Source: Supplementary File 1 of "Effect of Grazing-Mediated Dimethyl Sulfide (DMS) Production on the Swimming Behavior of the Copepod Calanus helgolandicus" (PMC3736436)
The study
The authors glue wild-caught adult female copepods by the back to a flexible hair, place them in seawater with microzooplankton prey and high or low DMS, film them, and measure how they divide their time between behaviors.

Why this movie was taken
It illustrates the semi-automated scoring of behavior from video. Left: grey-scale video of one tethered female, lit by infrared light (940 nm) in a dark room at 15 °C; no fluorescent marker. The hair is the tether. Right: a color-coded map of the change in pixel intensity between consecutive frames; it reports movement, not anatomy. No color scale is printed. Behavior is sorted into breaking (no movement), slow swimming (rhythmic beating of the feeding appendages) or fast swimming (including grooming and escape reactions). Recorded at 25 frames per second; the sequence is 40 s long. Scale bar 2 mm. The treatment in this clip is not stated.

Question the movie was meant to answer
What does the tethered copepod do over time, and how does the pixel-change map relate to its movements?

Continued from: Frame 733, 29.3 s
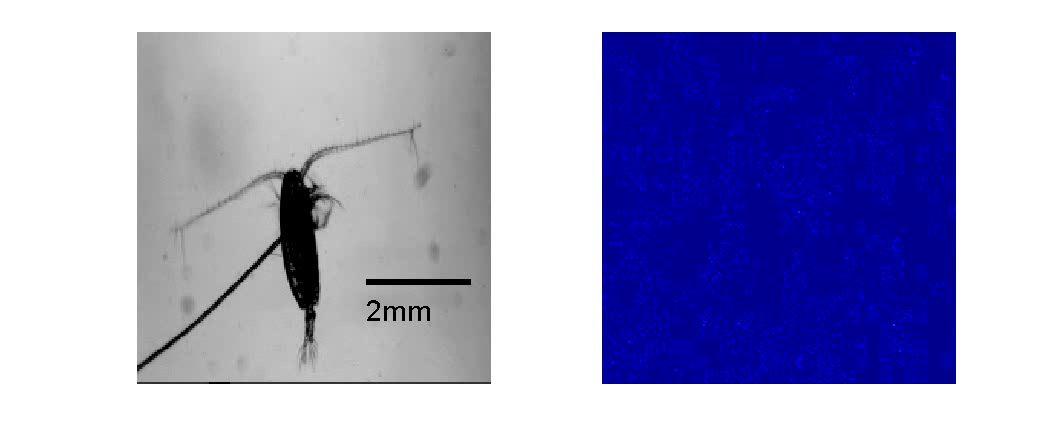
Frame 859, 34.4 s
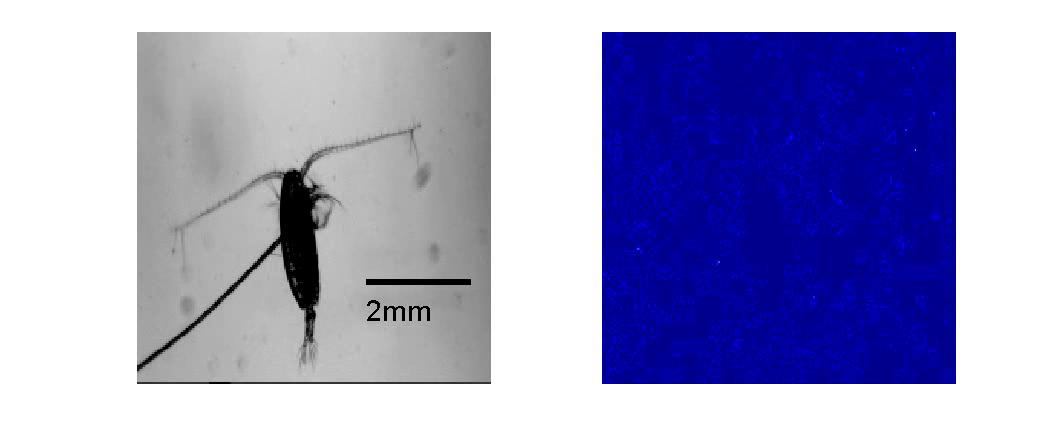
She stays at rest from 29.3 to 34.4 s, so the break after the kick has lasted almost 10 s since she stopped at about 24.6 s, against about 13 s of stillness before the kick. The feeding limbs remain sharply resolved, and the antennules, urosome and hair hold position.

The feeding limbs and antennules have kept essentially the same pose as in the pauses before the kick. This suggests a default resting posture, probably maintained by steady muscle tone and joint elasticity, that keeps the antennules deployed and the limbs ready to beat. Long rest on both sides of the kick also suggests that she had been in a low-drive state and returned to it, although one kick cannot establish that.

The map remains at background, and its few bright specks at 34.4 s do not trace her limbs or outline; they are noise or small particles drifting in the water. Breaking remains the appropriate score.

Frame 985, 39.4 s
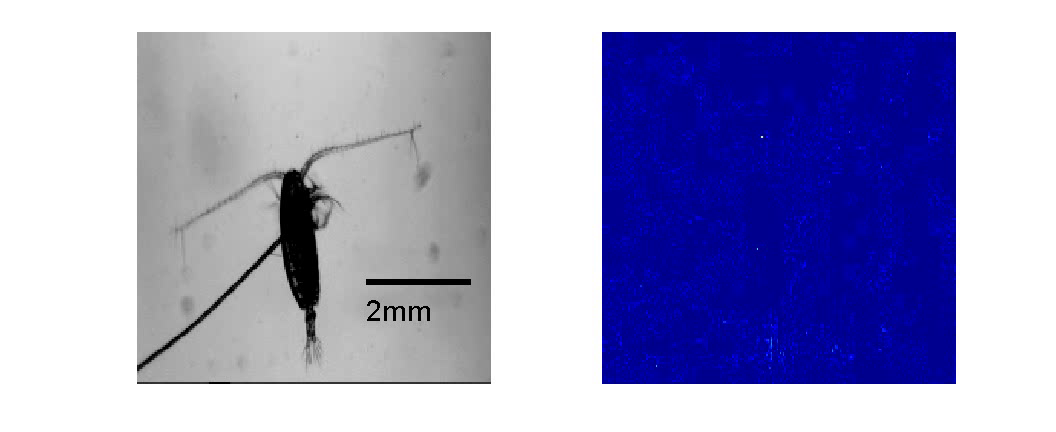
She ends her second long break, of about 13 s, with a slow-swimming bout from 37.6 to about 38.6 s, and is at rest again well before 39.4 s. No kick precedes it, so long rest can give way directly to feeding-type beating. The feeding limbs blur, the antennules stay spread, and she is carried up to about 0.18 mm headward and dorsally, then holds about 0.1 mm from rest. The urosome swings about 20 degrees ventrally and stays flexed, probably trimming pitch. Thrust falters briefly near 38.0 s, when she slips slightly back and recovers. On stopping she again springs about 0.1 mm past rest before settling.

This bout shows her feeding current at work. A small particle that had hovered near the tip of the dorsal antennule, drifting at only about 0.05 mm/s, is drawn toward her as she beats, accelerating from about 1.5 to 4.5 mm/s. It then turns and shoots tailward past her dorsal side at about 11 to 13 mm/s, appearing as a streak. The limbs thus pull water in from beside the antennule and drive it backward, which both samples the water and pushes her forward. This particle passes her and is not captured. Whether it helped start the bout cannot be told.

The map marks whole-body shifts at the start, near 38.0 s and at the stop, and otherwise the limbs and tail, with the particle as a separate moving spot. By 39.4 s only weak tail signal remains as the urosome relaxes.

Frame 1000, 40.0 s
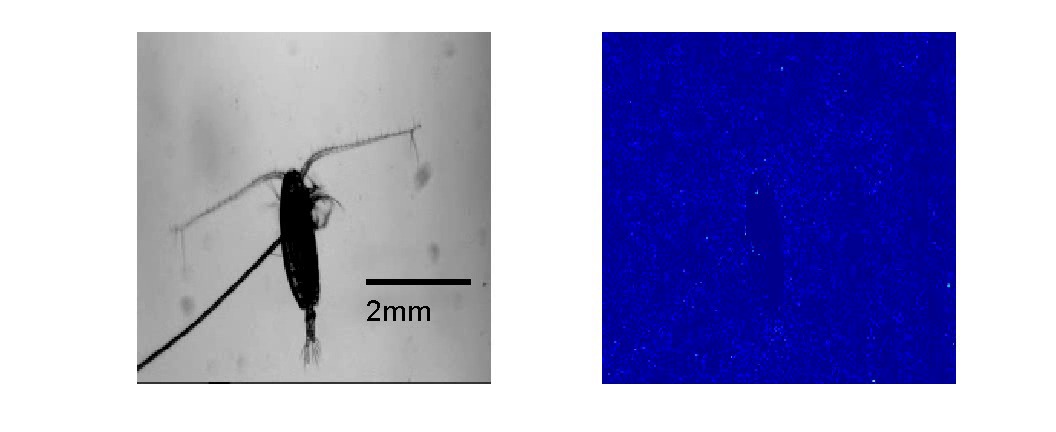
She remains in a break through the end of the recording, with the feeding limbs sharply resolved and the spread antennules, body and hair back at their resting positions. The weak tail signal fades to near background as the urosome finishes relaxing from its ventral flexion. Overall, long pauses are interrupted by short bouts of feeding-type swimming and one escape-type kick, which led into a swimming bout; no trigger can be identified.

Two small particles ahead of her head still move tailward, one nearing her head by 40.0 s. The nearer one is slowing, from about 1.1 mm/s just after the limbs stopped to about 0.6 mm/s now. Late in the long breaks, particles in the same region barely moved or crept slightly headward, so this drift is probably not simple sinking but the residue of her own feeding current, which takes seconds to die away. Even at rest she is therefore briefly bathed in water drawn from ahead of her, which could carry dissolved cues to her antennules. She shows no visible response to the particle. The broader speckle at 40.0 s matches no limb movement and is probably noise.

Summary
The tethered *Calanus* female alternates between rest and short bouts of limb-driven thrust. At rest her antennules stay spread, her feeding limbs are held still, and the hair returns her to the same position. In slow swimming the feeding limbs beat too fast to resolve, the urosome usually flexes ventrally, and she is pushed about 0.2 mm headward and dorsally before easing to about 0.12 mm, where thrust balances the bent hair. When beating stops she springs about 0.05 to 0.1 mm past rest and settles within about 0.2 s.

She makes four early bouts, at 3.4 to 4.2, 5.9 to 6.6, 7.6 to 8.0 and 9.2 to 9.7 s, separated by 1 to 1.7 s. She then rests for about 13 s. At 22.9 to 23.1 s she makes an escape-type kick: the antennules fold tailward and reopen, and the swimming legs probably sweep back. She passes straight into slow swimming until about 24.5 s, rests for another 13 s, swims from 37.6 to 38.6 s, and rests to the end. In all she beats her feeding limbs for about 5 s of the 40 s. No trigger can be identified.

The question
The movie answers this clearly for the main states. She rests for almost nine-tenths of the time, with six slow-swimming bouts of about 0.4 to 1.4 s, one of which follows a fast kick.

In breaks (0.0, 11.8, 40.0 s) the map shows only background speckle and drifting particles. In steady slow swimming (24.3 s) its signal is concentrated at the feeding limbs. In the kick (23.1 s) it covers antennules, body edges, urosome and hair. Starts and stops of slow swimming (5.9, 6.7 s) also light up the whole body, because she shifts on her tether. The map scores places that darken, so it marks where she arrives and not what she leaves. It reports displacement, not muscular effort, and location matters as well as intensity. Beat frequency, triggers and any DMS effect are not answered.

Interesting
1. The feeding current is visible. Particles near the dorsal antennule that drift at about 0.1 mm/s or less in breaks are drawn toward her at up to 4 mm/s or so when she beats (23.3 to 23.7 s, 37.7 to 38.4 s), and one then passes tailward at 11 to 13 mm/s. After a stop, water ahead of her still drifts tailward at about 0.5 to 1 mm/s and slows over seconds. The entrainment is clear, the after-flow rests on few particles. Short bouts may thus keep water renewed during pauses; particle-image velocimetry with tracer dye would test this.

2. The kick ends a 13 s break and passes into slow swimming within about 0.3 s. The feeding-limb rhythm may restart as part of escape recovery, but with one kick the link is weak, and the bout at 37.6 s starts without a kick. Controlled water pulses with high-speed video would show whether kicks reliably evoke beating.

3. The urosome bends ventrally, then flicks dorsally with shrinking size at 23.2, 23.4 and 23.6 s, before settling slightly ventral. This may be a damped pitch correction. The movement is clear and its function is a guess; drag may contribute. Force and torque on a calibrated tether, or free-swimming three-dimensional tracking, could test it.

4. Four bouts come within about 6.5 s, whereas the two later breaks each last about 13 s. She may switch between active and low-drive states, or the clustering may be chance. The timing is firm, but 40 s from one animal gives low confidence in its meaning. Full-rate scoring of hours from many females, fed, starved and with varied DMS, would test for bout clustering.

